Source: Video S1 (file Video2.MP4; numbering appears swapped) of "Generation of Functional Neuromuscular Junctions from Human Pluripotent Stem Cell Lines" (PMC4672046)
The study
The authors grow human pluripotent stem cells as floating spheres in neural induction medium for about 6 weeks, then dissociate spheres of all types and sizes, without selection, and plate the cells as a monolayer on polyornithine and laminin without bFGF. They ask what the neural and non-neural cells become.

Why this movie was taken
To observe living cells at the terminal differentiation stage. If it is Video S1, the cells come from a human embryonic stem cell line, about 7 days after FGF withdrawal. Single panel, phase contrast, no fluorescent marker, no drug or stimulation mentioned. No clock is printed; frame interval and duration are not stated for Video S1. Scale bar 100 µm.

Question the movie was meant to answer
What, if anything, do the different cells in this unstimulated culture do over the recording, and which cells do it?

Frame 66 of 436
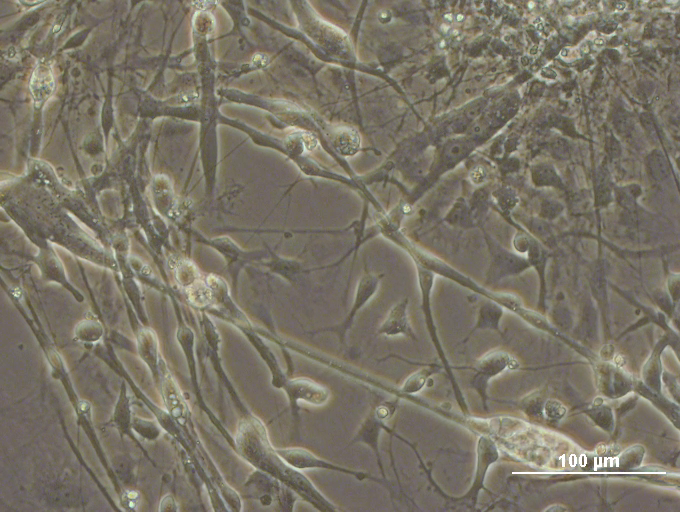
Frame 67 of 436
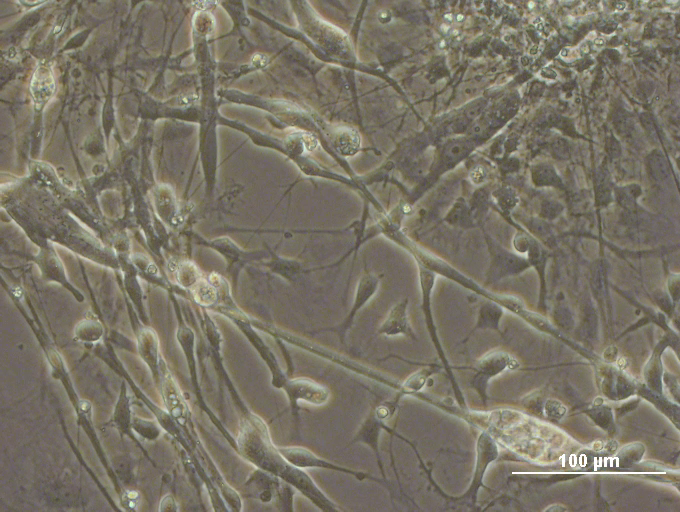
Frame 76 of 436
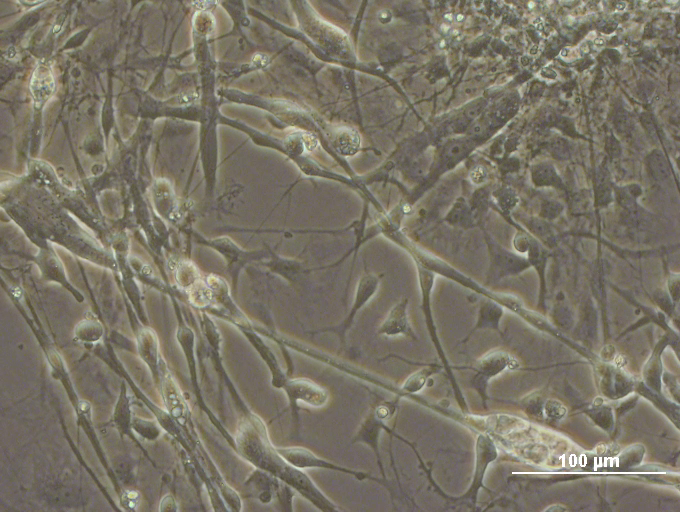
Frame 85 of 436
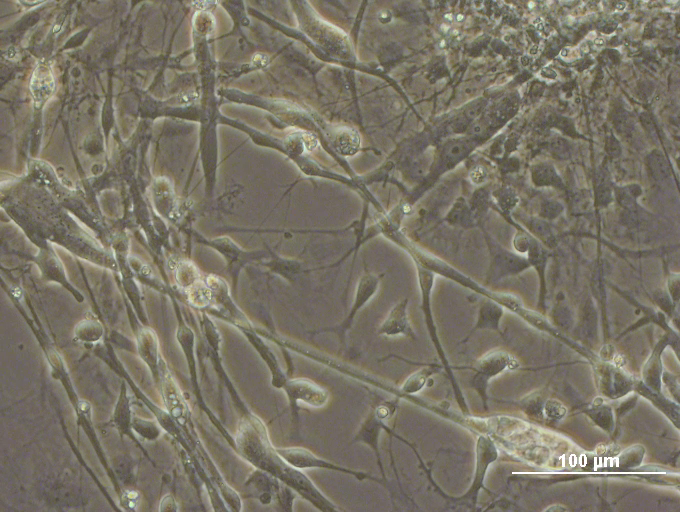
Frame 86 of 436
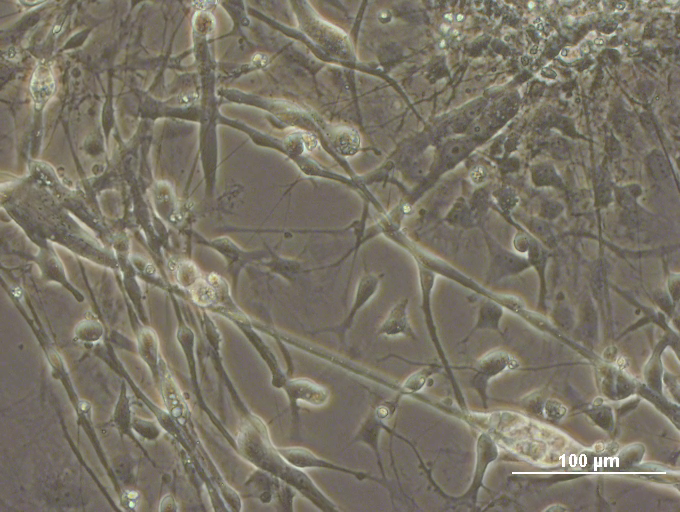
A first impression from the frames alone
Three apparently separate contractile parts twitch together in four of four irregular events. Seen: joint contractions begin at frames 66, 86, 219 and 309 (intervals of 20, 133 and 90 frames). All three parts take part each time, while neuron-like cells in the gap stay still. No stimulus is reported. Established: muscle cells grown from human pluripotent cells can contract spontaneously, but separate skeletal myotubes are not normally expected to beat as one unless they are fused, coupled or share an input. Inference: four coincidences in rare events imply a link. It could be a common motor-neuron input, gap junctions between immature myotubes, a hidden syncytial connection, or stretch-triggered firing of one by another. A shared neuronal input would mean that an unselected neural culture built a functional nerve-muscle circuit.

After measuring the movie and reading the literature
Neighbouring muscle strands twitch together in a dish
In one field of one unstimulated human stem-cell culture, three muscle strands that look separate within the frame moved within about one video frame of each other in 4 of 4 twitches, while the neuron-like cells measured between them stayed still; what links the strands was not tested.

The tests that would show why these strands move together (calcium or voltage imaging, blockers, cutting, a wider field) cannot be run on this movie. What follows separates what is seen from what is inferred.

The movie is a short recording of one field of a human embryonic-stem-cell culture with muscle and neural cells. It is the field of Figure 1A; the paper's other file is the slow time-lapse, so the two are swapped.

Seen: in 4 of 4 twitches, starting at frames 66-67, 86, 219 and 309-310, cable 1, the cable-2 junction and the left bundle all move, with peaks 48 to 133 times the background spread. A gap neuron and a large upper-right myotube give no event by the same test. Strands move 5 to 16 pixels, gap neurons about 0.1, so the stage did not jump. Rise times agree to about half a frame.

Which parts pull was rechecked in all four events. The bundle shortens by 10 to 13 pixels in 4 of 4. Cable 2, by contrast, becomes 4 to 7 pixels longer between its upper end and its junction in 4 of 4, so its visible length is mostly being pulled. Its puller seems to lie at the right edge, where displacement falls again in 4 of 4, but the tracking there is weak. Some points in the middle of cable 2 do not fit a smooth stretch, so local contraction there cannot be excluded. 'Three contractile parts' is therefore more than the pixels show: one shortens clearly, one probably just at the frame edge, and cable 1's own shortening could not be measured.

Inferred: direct coupling of myotubes by partial fusion, branching outside the frame or gap junctions is my first choice (about 50%). Cable 1 touches the bundle, and cables 1 and 2 leave the frame about 40 µm apart on converging lines, so they are separate only within the frame. Neuron-free rat myotubes burst together, attributed to partial fusion. Shared nerve input gets about 22%: the paper found 34 functional junctions among 330 myotubes, in iPSC-derived cells. Passive dragging gets about 15% and stretch-triggered firing about 12%. Cable 2 scales somewhat differently from other parts between two events (1.11-1.27 against 0.96-1.09), which weakly opposes one rigid body.

The paper reports spontaneous contraction here, not joint timing; all six figures and the main text were read. Nerve-driven synchronous contraction with proof is published. The shared twitch is real, in one field, and a new case of a known kind. The coincidence supports some link, mechanical or electrical; a nerve-muscle circuit is not shown.

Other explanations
Common motor-neuron input, about 22%. For: the paper finds working junctions in the same kind of culture (NMDA evokes myotube action potentials, mEPPs). Against: 34 functional junctions found among 330 myotubes; those recordings are iPSC-derived and this movie ESC-derived; no blocker used; the neuron-like cells measured here do not move, which says nothing about whether they fire. 
One contractor dragging the rest passively, about 15%. For: visible cable 2 is on balance stretched in 4 of 4 events and the sheet around the bundle is pulled by 1-3 px. Against: the bundle shortens itself in 4 of 4; cable 2 is pulled away from cable 1 and the bundle, towards the lower right; cells lying between stay still. The second shortening place is only suggested, so this rival is stronger than I first put it. 
Stretch-triggered firing, about 12%. For: strands pull on neighbours. Against: no first mover ahead by a whole frame; the visible thin link from cable 2 towards the swelling is still in its middle (at most 0.3 px in each direction at (440,340) and (450,370)) while its ends move. A delay under one frame cannot be excluded. 
Stage jolt, splice or codec artefact, under 1%. Chance: negligible, four rare events in about 400 frames matched to one frame.

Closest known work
Nearest: PMC5095645 (opened at passages): rat primary myotubes without neurons; spontaneous bursts together on electrodes across 0.8 mm, attributed to partly fused, electrically coupled myotubes. Same: spontaneous joint activity of neighbouring myotubes. Differs: rat, electrical recording, no neurons. 
PMC10730704 (opened at passages): human stem-cell neuromuscular culture; spontaneous contraction blocked by curare, synchronous contraction driven by light-activated neurons. Same: neurons and muscle from one line, adherent. Differs: day 50-100, with drug and optogenetic proof. 
PMC7712960 (opened at passages): human iPSC myotubes contract spontaneously, and synchronously with imposed stimulation. 
PMC4672046 (source, opened): contraction of this field, not its joint timing. 
PMC7599749 (abstract only): human myoblasts with rat spinal explants. 
Left as new: only that 4 of 4 unstimulated twitches in this one human embryonic-stem-cell field were shared between strands.

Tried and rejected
Pacemaker from onset latencies: the 4 of 4 lead of the cable-2 junction is not proof, because displacement of a bent strand is not activation time and compression correlates successive frames (lag-1 residual correlation 0.75). 
A smooth stretch of all visible cable 2: rejected after the recheck, which found middle points that do not fit; only the end-to-end lengthening is kept. 
Far right-edge point of cable 2: failed forward-backward tracking. 
Cable 1's own shortening as a number: its smooth length cannot be tracked along its axis. 
A fifth event at frame 250: no motion. 
The visible thin link as a lever between cables: middle still. 
Repeat in the other movie: 30-min interval.

